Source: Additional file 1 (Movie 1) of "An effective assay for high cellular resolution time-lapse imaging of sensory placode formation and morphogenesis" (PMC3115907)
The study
The authors culture slices of chick embryo head (about 0.5-0.8 mm thick, cut across the trigeminal region) in collagen on glass-bottom dishes at 38°C with 5% CO2, and film them on an inverted widefield microscope to follow trigeminal placode cells, which arise in the surface ectoderm and form sensory neurons.

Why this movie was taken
It is a control for the condition of the cultured tissue. At each time point one bright-field image was taken at the middle plane of the z-stack, in parallel with fluorescence imaging. This movie shows only bright-field, so there is no fluorescent marker. Single panel; labels on the opening frame: ecto, surface ectoderm; mes, mesenchyme; nt, neural tube. One image every 3 min for 8.4 h, 20× objective, shown at 6.5 fps; the file contains many repeated frames. No clock or scale bar is seen in the first and last frames. The embryo stage of this slice is not stated; the study used about stages 12-18.

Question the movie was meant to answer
How do the growth and integrity of the slice's ectoderm and mesenchyme fare over hours of culture and imaging?

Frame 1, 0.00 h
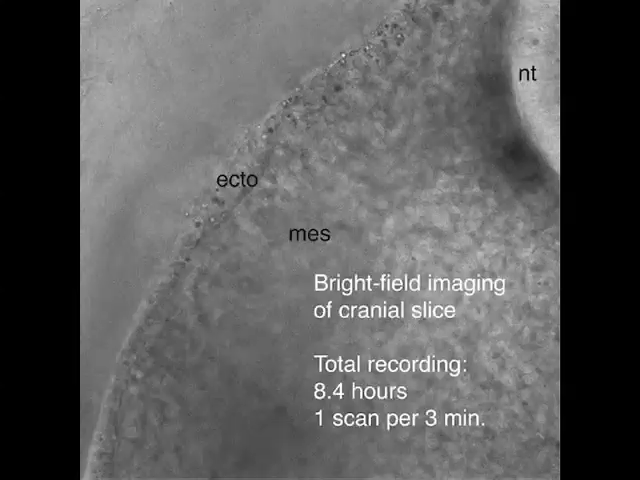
The surface ectoderm, mesenchyme and neural tube of an embryonic chick head are being kept alive together in this slice, so that cells can keep migrating between their normal neighbours. In the chick, trigeminal placode cells leave the ectoderm, move through the mesenchyme and gather with neural crest cells to form the trigeminal ganglion. The mesenchyme is a loose mesh of crest- and mesoderm-derived cells in matrix, while the neural tube wall is a dense, proliferating epithelium. Without a marker, placode, crest and mesoderm cells cannot be told apart here; the film instead tests whether the tissue that supports them stays intact and grows.

At the start the slice looks whole. The ectoderm forms a continuous outer boundary against the collagen, and the mesenchyme fills the space beneath it with packed, mottled cell outlines and no obvious gaps. The dark band beside the clear area marked nt is probably the thick neural tube wall, with the clear area its lumen. Small round, refractile or dark bodies dot the ectoderm, especially along its upper half; they may be cells damaged by slicing, shed or dying cells, or rounded dividing cells. One frame cannot separate these, nor show whether the tissue is growing.

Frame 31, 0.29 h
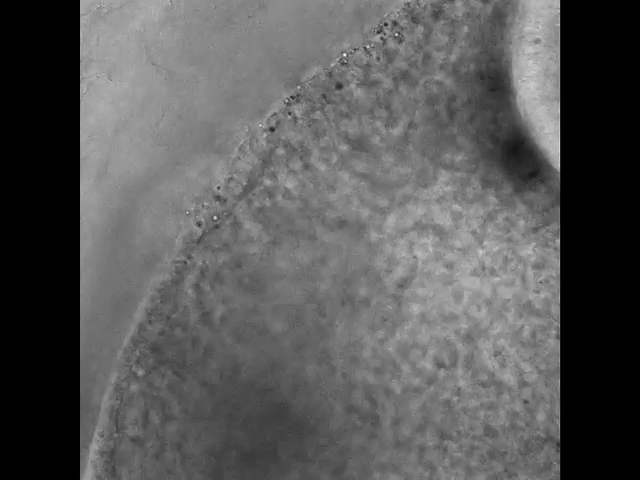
The tissue holds steady, but this says little about its health, because the opening picture is simply held: only one 3-minute imaging step separates it from this view. Growth and cell rearrangement in embryonic tissue usually need longer to show. The ectoderm keeps its unbroken edge against the collagen, the mesenchyme opens no gaps, and the neural tube wall keeps its curve, so nothing collapses or retracts at once. The mesenchyme's fine mottling looks crisper, which probably reflects a softer opening picture rather than cells jostling.

Midway along its visible length, where the opening label partly hid it, the ectoderm shows as a thick band, with a dark line marking it off from the mesenchyme. This could be a thickened, placode-like epithelium, or ectoderm cut obliquely. Many of the small round bodies remain in nearly the same places, as expected over so short a step; dividing, dying and cut-damaged cells all remain possible.

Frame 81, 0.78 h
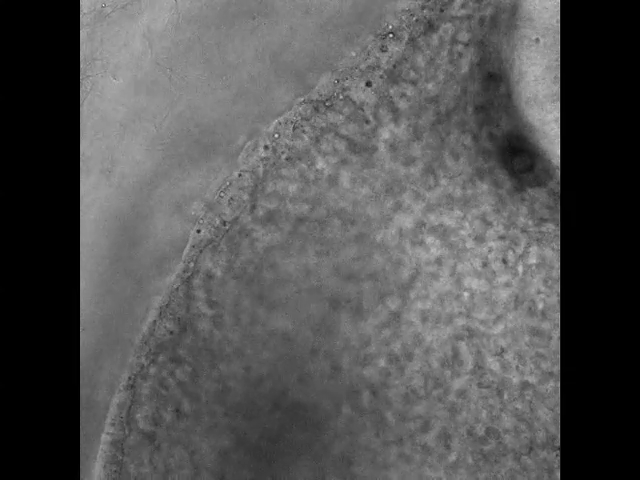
The slice remains whole, and its flank is drawing in rather than growing. The ectoderm edge moves inward along its whole visible length, including its thick middle, and the mesenchyme just beneath the far end moves in with it, while deep mesenchyme near the neural tube shifts much less. Cells moving together with the border favour real tissue movement over a focus change alone. Tension in freshly cut tissue, from epithelium and mesenchyme pulling on edges no longer held by their neighbours, is a likely cause; a slow focus shift through a sloping surface could add to it.

The ectoderm's inner border now follows more of its length, which suggests a continuous epithelial sheet over the mesenchyme. Its middle portion is still the thickest, so a placode-like thickening remains possible but unproven. The dark part of the neural tube wall has resolved into a narrower band with a ring-like body of unknown identity.

Different small round bodies come into view along the ectoderm as the tissue shifts and focus changes, so their turnover cannot be read as shedding, death or ingression. The mesenchyme stays packed, with no tears.

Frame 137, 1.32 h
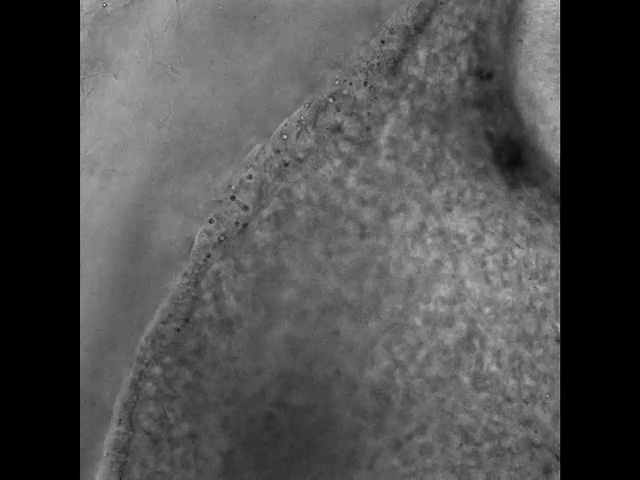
The slice is still settling inward over this half hour. The ectoderm's edge has largely stopped creeping in nearest the neural tube, but its thick middle and the end farthest from the neural tube keep drawing in; since the opening, the middle has moved inward by about half its own thickness. The sheet stays continuous throughout. Slowing that spreads along the edge fits relaxation of a freshly cut tissue better than progressive shrinkage, though it does not rule out focus drift.

The ectoderm's thick middle stretch now holds more dark, round bodies, which appear gradually and then stay for several images. Rounded dividing cells or dying cells could both look like this; none is seen splitting, fragmenting or entering the mesenchyme.

Just beneath the ectoderm, some mesenchymal outlines look more star-shaped, as expected of cells linked by protrusions. Deeper, a pale, narrow strip emerges and persists, perhaps a small vessel or a matrix-filled space rather than a tear.

The neural tube wall stays intact around its lumen. Its ring-like body fades steadily into a diffuse dark patch, probably by leaving the focal plane, so it cannot be read as a dissolving structure.

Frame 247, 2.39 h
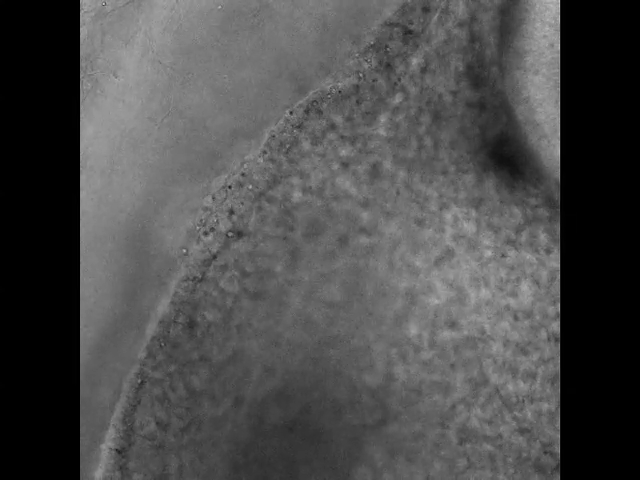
The slice stops drawing in and starts to push outward in places, just over two hours into imaging. The ectoderm's thick middle broadens and its outer edge moves back out into the collagen, and the stretch nearest the neural tube lies slightly farther out. Between them the edge draws in where a small fold had protruded just above the thickened middle, and the end farthest from the neural tube does not yet advance. Swelling or thickening of the epithelium, cells rearranging within it, or a different optical level could each explain this patchwork, and uniform growth would not.

In the thick middle stretch, a few large dark bodies, including a close pair, last until about 2.2 h, then give way to more numerous small refractile ones. Fragmenting dying cells would look like this, but so would refocusing, and no body is followed as it breaks up.

The mesenchyme remains packed. Its pale strip persists in altered form, favouring a real space or vessel. Beside it, the neural tube wall keeps its curve, while its dark patches blur together, probably by defocus rather than tissue loss.

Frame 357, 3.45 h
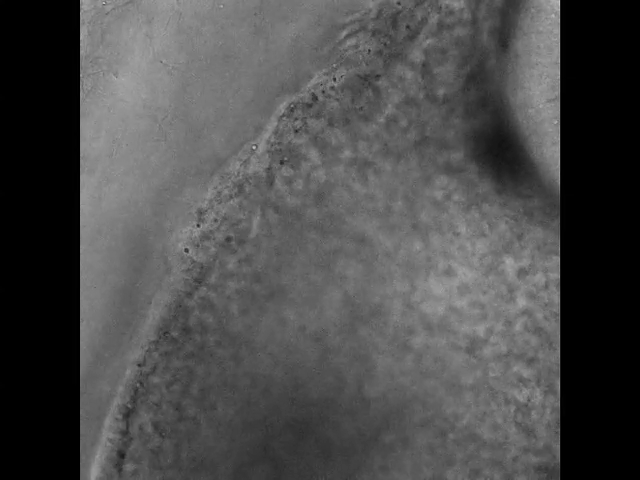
The ectoderm is advancing into the collagen along most of its length while the slice stays whole, most strongly next to the neural tube. There, from about 2.9 h, several fine ridges fan out past the former edge, and they persist and become clearer. The epithelial sheet may be buckling as it expands, or its cells may be spreading onto the collagen; a sloping surface coming into focus could also contribute. The middle and the stretch above it move out more modestly, and the end farthest from the neural tube has barely begun, all as a continuous border.

In the thick middle stretch, a bright refractile body at the margin fades by about 2.9 h, and a dark one later lies at almost the same spot. If it is the same body, its contrast reflects focus, which weakens the fragmentation reading I offered earlier. Just beneath, a slender pale streak persists, perhaps an elongated cell or a narrow matrix space; ingression cannot be inferred.

The deep mesenchyme loses sharp outlines as the neural tube's dark patch broadens. Defocus is likely, since the lumen border holds and no tear opens, but the collagen stays as crisp as before, so tissue becoming thicker or cloudier could contribute.

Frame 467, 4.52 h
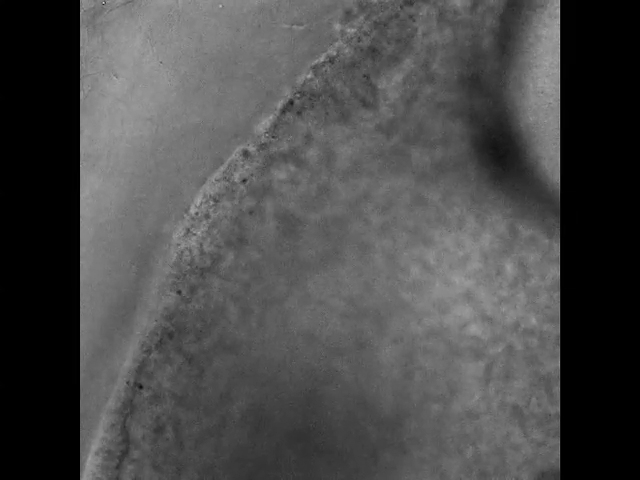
The ectoderm keeps advancing into the collagen and evens out its contour as it goes. The fan of ridges nearest the neural tube weakens gradually and is mostly gone by about 4.4 h, while the convex stretch next to it flattens into a straighter border. Because the ridges fade, stable spreading of cells onto the collagen, which I offered earlier, now looks less likely; a fold that smoothed out or left the focal plane fits better.

The ectoderm's middle, the stretch nearest the neural tube and the far end all lie farther out than an hour ago. Specks in the collagen stay put, so a shift of the whole field does not explain this. Tissue growth could, but so could spreading, redistribution of tension or a different optical level. In the collagen off the fading fan, a thin, straight bright line appears by about 4.45 h, perhaps a slender cell process or a collagen fibre under tension.

In the flattening stretch, a dark body persists at the margin from about 3.8 to 4.35 h without visibly dividing, breaking up or moving inward. The mesenchyme stays free of tears, although its deep outlines keep softening, and the neural tube wall keeps its curve.

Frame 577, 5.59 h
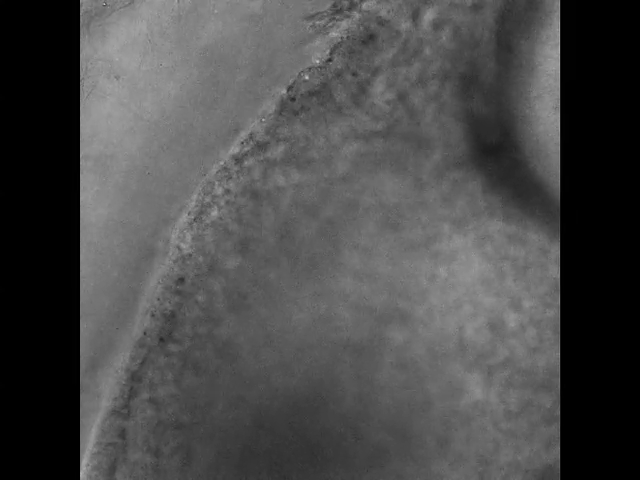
The ectoderm nearest the neural tube is becoming ragged again, while the rest of the sheet stays continuous, smooths its contour and keeps moving outward. A dark body lies just outside the edge by about 4.7 h, more join it by about 5.05 h, and from about 5.3 h a fan of irregular strands grows from the same place. Cells may be spreading onto or loosening into the collagen, or the earlier fold may have returned to focus; this step-by-step build-up means I dismissed spreading too readily. The straight line seen in the collagen lengthens, then fades by about 4.9 h. Several bright bodies persist at the nearby margin from about 4.7 h, possibly rounded or dying cells, but none visibly divides or leaves.

Beneath this stretch, the pale streak and its dark flank gradually break up into mottled, slanting outlines. Mesenchymal cells could be rearranging and closing a matrix-filled space, though a changing focal level could also blur it out. The neural tube's lumen border begins to creep toward the lumen, so the slice is widening on both its outer and inner sides. Growth or spreading would do this, as would a new optical level through sloping walls. No tear or collapse appears in the mesenchyme.

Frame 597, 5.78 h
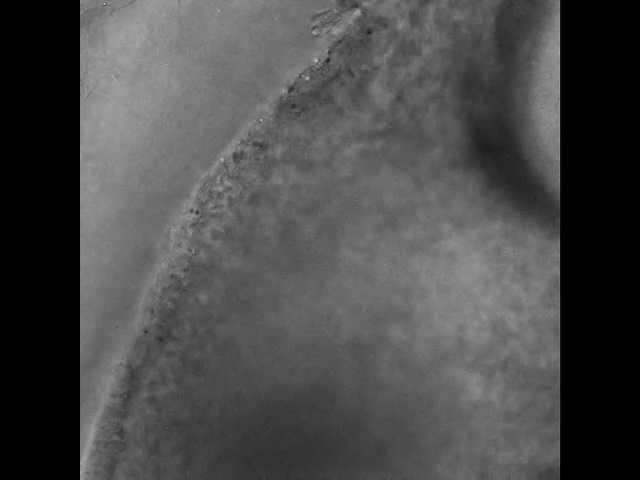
The ectoderm stays intact over these 11 minutes and barely moves, as expected for a tissue advancing over hours. The collagen and the lumen show no overall gain in sharpness, so there is no sign that the whole view refocused. Nearest the neural tube, the irregular strands form a small cluster of blunt, finger-like lobes joined to the margin, with a straighter, continuous border beside them. I called this stretch ragged earlier; a local outgrowth or fold of tissue now fits better than a loosening sheet, although spreading or partly detached cells remain possible.

In the thick middle stretch, a close pair of dark bodies becomes distinct by about 5.7 h and stays at the margin. They could be daughter cells or dying fragments, but no separation is visible. Just beneath them, fine slanting outlines emerge, perhaps elongated cells lying across the epithelium or at its base; none can be followed inward, so ingression is not shown. The mesenchyme and neural tube wall show no tear or collapse.

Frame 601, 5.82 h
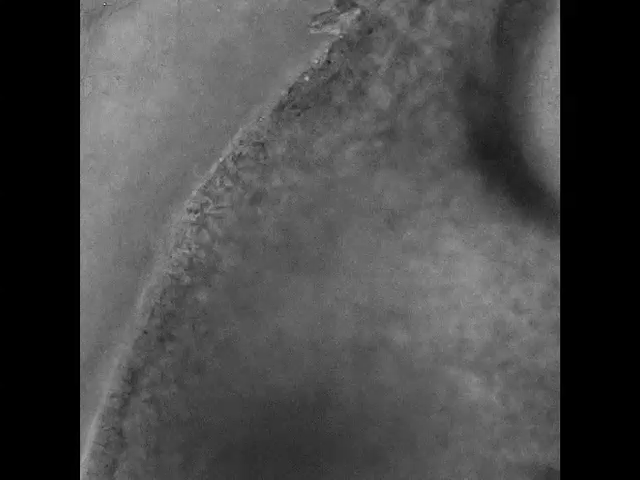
The slice shows no reliable biological change in this single 3-minute step. Fine texture jumps at once in the ectoderm, mesenchyme, lumen and even the cell-free collagen, which living tissue cannot do; the movie file redraws its whole picture here, as it did at about 1.45, 2.9 and 4.35 h, so new outlines cannot be trusted as cells or as a new optical level.

This matters most under the ectoderm's thick middle stretch, where branching outlines suddenly seem to form an open mesh. Mesenchyme is indeed built of star-shaped cells linked by processes, but this appearance is no evidence for them, nor for cells leaving the epithelium.

What does carry over is structural. The ectoderm's outer edge and the neural tube wall lie where they were and remain continuous. The paired dark bodies stay in place without separating, and the lobes nearest the neural tube are still attached to the margin. Their merged, sharply notched look here is too uncertain to count as a change in shape.

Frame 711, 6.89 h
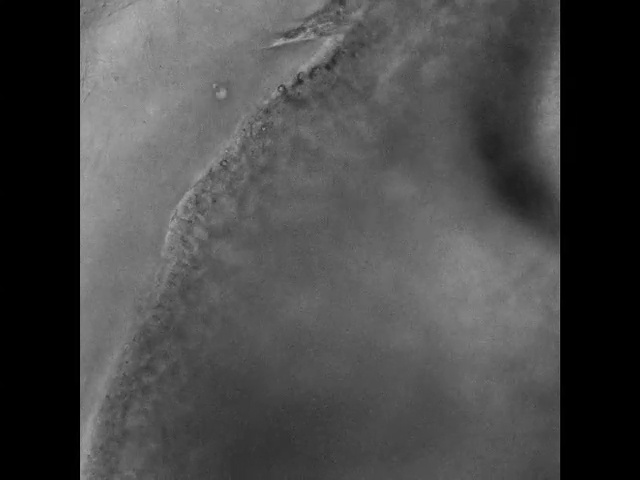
The ectoderm is being remodelled locally while it continues to advance and the slice stays whole. Nearest the neural tube, the blunt lobes draw out steadily into a long, pointed projection still joined to the margin, with a clear cleft between it and the ectoderm. Its gradual extension over an hour favours a real outgrowth, perhaps cells spreading along collagen or a flap of epithelium peeling outward. In the thick middle stretch, the sheet bulges outward from about 6.2 h and stays out, with rounded cell outlines packed inside. The edge there has now advanced by about the thickness of the sheet since 1.3 h, as growth or buckling would produce, although flattening of the slice could too.

A row of dark round bodies builds up along the margin between these sites by 6.35 h and persists. Dividing or dying cells remain possible, and none is seen separating. Two round bodies in the collagen appear only at the end, perhaps shed cells or debris.

The neural tube's lumen border keeps shifting toward the lumen, through wall expansion, tissue movement or a sloping focal plane. Deep mesenchymal outlines fade further without a tear, while the collagen stays crisp; defocus deep in the slice or thicker, cloudier tissue could each explain this.

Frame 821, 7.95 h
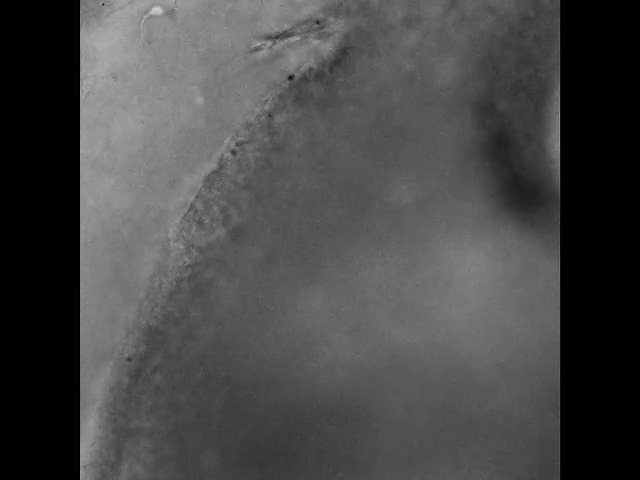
Cells in the collagen just outside the ectoderm now look alive and motile, so my suggestion at 6.89 h of shed cells or debris probably missed migrating cells. One switches repeatedly between round and elongated from one 3-minute image to the next. If it is the same cell throughout, it moves a few cell diameters away from the slice and most of the way back by about 7.2 h, at up to one or two diameters per image. It turns dark and blurred on the way, as if passing through the focal plane, and later becomes faint and slender, then compact again. A second cell, visible from about 7.15 h, creeps a short way, then stays put with a long curved process. Such fast, amoeboid movement would fit a macrophage better than a mesenchymal cell; chick macrophages first appear in the yolk sac at about stage 13 (PMC4369834). No exit from the tissue is seen.

The ectoderm stays continuous as its middle bulge flattens, but it gives back only part of its outward advance. The pointed projection persists but splits into looser strands, while fewer bodies remain distinct along the nearby margin.

The neural tube's lumen border keeps moving toward the lumen while the upper outer edge of the dark patch nearly holds, favouring wall thickening over whole-tissue drift, though a sloping focal plane remains possible. The mesenchyme shows no tear, but it is too blurred to judge individual cells.

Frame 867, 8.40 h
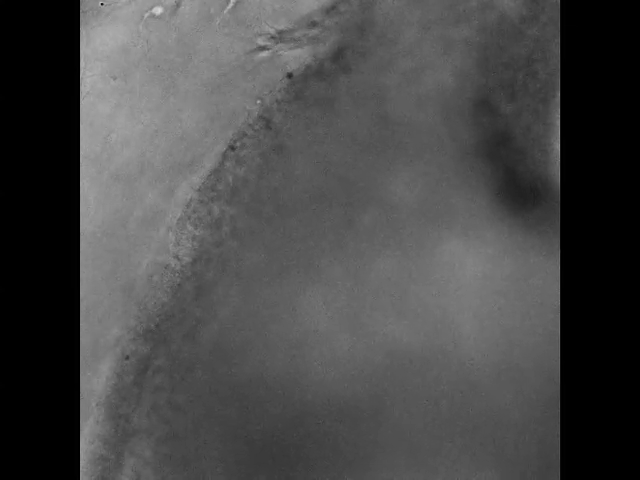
The slice ends its 8.4 h in culture still whole, with movement continuing at its edges. The ectoderm remains continuous, and its middle keeps nearly the same contour, so the flattening I noted has slowed and most of its earlier outward advance is kept. The projection nearest the neural tube stays attached while its tip splays into several strands, as would fit tissue spreading along collagen, although a loosening flap is possible.

Of the two cells I followed in the collagen, the shape-changing one is last clear as a compact body and fades from view by about 8.1 h. A faint pale body nearer the ectoderm at about 8.3 h may be the same cell, so leaving the focal plane is more likely than death, which cannot be excluded. The other becomes rounder while keeping its curved process. A new slender process appears nearby from about 8.2 h, perhaps from another migrating cell.

The neural tube's lumen border edges farther inward, again consistent with wall thickening or a sloping focal plane. No tear or collapse appears, so overall integrity is well supported. The border's net advance fits growth but could also be spreading, and deep mesenchymal health cannot be judged through the blur.

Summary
The slice keeps an ectodermal sheet, loose mesenchyme and neural tube wall in their normal arrangement, so cells can still move and signal across tissue boundaries. In chick embryos, placode cells cross this ectoderm-mesenchyme border to build the trigeminal ganglion; no such crossing can be identified here without a marker. The ectoderm drew in along its whole length until about 1.3 h, and a little later at the far end, with mesenchyme under the flank moving along, probably as the cut tissue relaxed. It then advanced into the collagen, gradually and eventually along its whole length, until about 6.5-7 h; the middle moved by about its own thickness, then gave part of this back. Ridges appeared nearest the neural tube from 2.9 h and faded by about 4.4 h. Strands and lobes grew there from about 5.3 h, drew out into a projection by 6.9 h and splayed by 8.4 h. The sudden mesh at 5.82 h belongs to the movie file, not the tissue. From about 6.9 h, motile cells appeared in the collagen outside. The lumen border moved toward the lumen from about 4.5 h. No tissue tore or collapsed. Because the opening picture is held, times in the first hours read up to 0.24 h late.

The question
The movie answers this partly. Integrity is well supported: from 0.00 to 8.40 h the ectoderm remains a continuous border, and the mesenchyme shows no tear or sustained shrinkage. Living activity is suggested by the projection and by cells that move and change shape after 6.9 h. Growth is plausible but unproven. After the first hour or so the ectoderm advanced outward for about five hours, and the lumen border later moved the other way, so the tissue between them widened while a speck in the collagen barely moved. This fits growth, but also spreading, flattening of the slice or a slow change of optical level through sloping sides. Deep mesenchyme loses most of its fine detail, steadily from the first hour, while the collagen stays equally crisp. Its cell health therefore cannot be judged; imaging deeper in the slice, thicker tissue or declining health could each explain the blur.

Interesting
1. The ectodermal margin nearest the neural tube extends a projection (5.3-8.4 h). Cells may be migrating together along collagen, or a cut flap may be peeling away. I am fairly confident that it extends, but unsure of its tissue. Labelling the ectoderm and mesenchyme separately, with z-stacks, would identify it; blocking actomyosin or integrins would test active spreading.

2. Cells outside the ectoderm move and change shape in the collagen (6.9-8.4 h). One seems to cover up to one or two cell diameters in 3 minutes and to reverse direction, which would suit a macrophage better than mesenchyme or neural crest. Chick macrophages first appear in the yolk sac at about stage 13 (PMC4369834), within this study's stage range, but this slice's stage is unknown. I am fairly confident that they are alive, less so that each is one cell throughout. Macrophage markers, lineage labels and faster z-stacks would test this.

3. The neural tube's lumen border moves inward (from about 4.5 h) as the wall region broadens, while the ectoderm is advancing the other way until about 7 h. Slicing removes lumen pressure, so the wall might relax inward; proliferation could also thicken it, and the whole slice may be flattening. My confidence in the cause is low because the optical level may change. Membrane-labelled z-stacks and division counts would separate these.

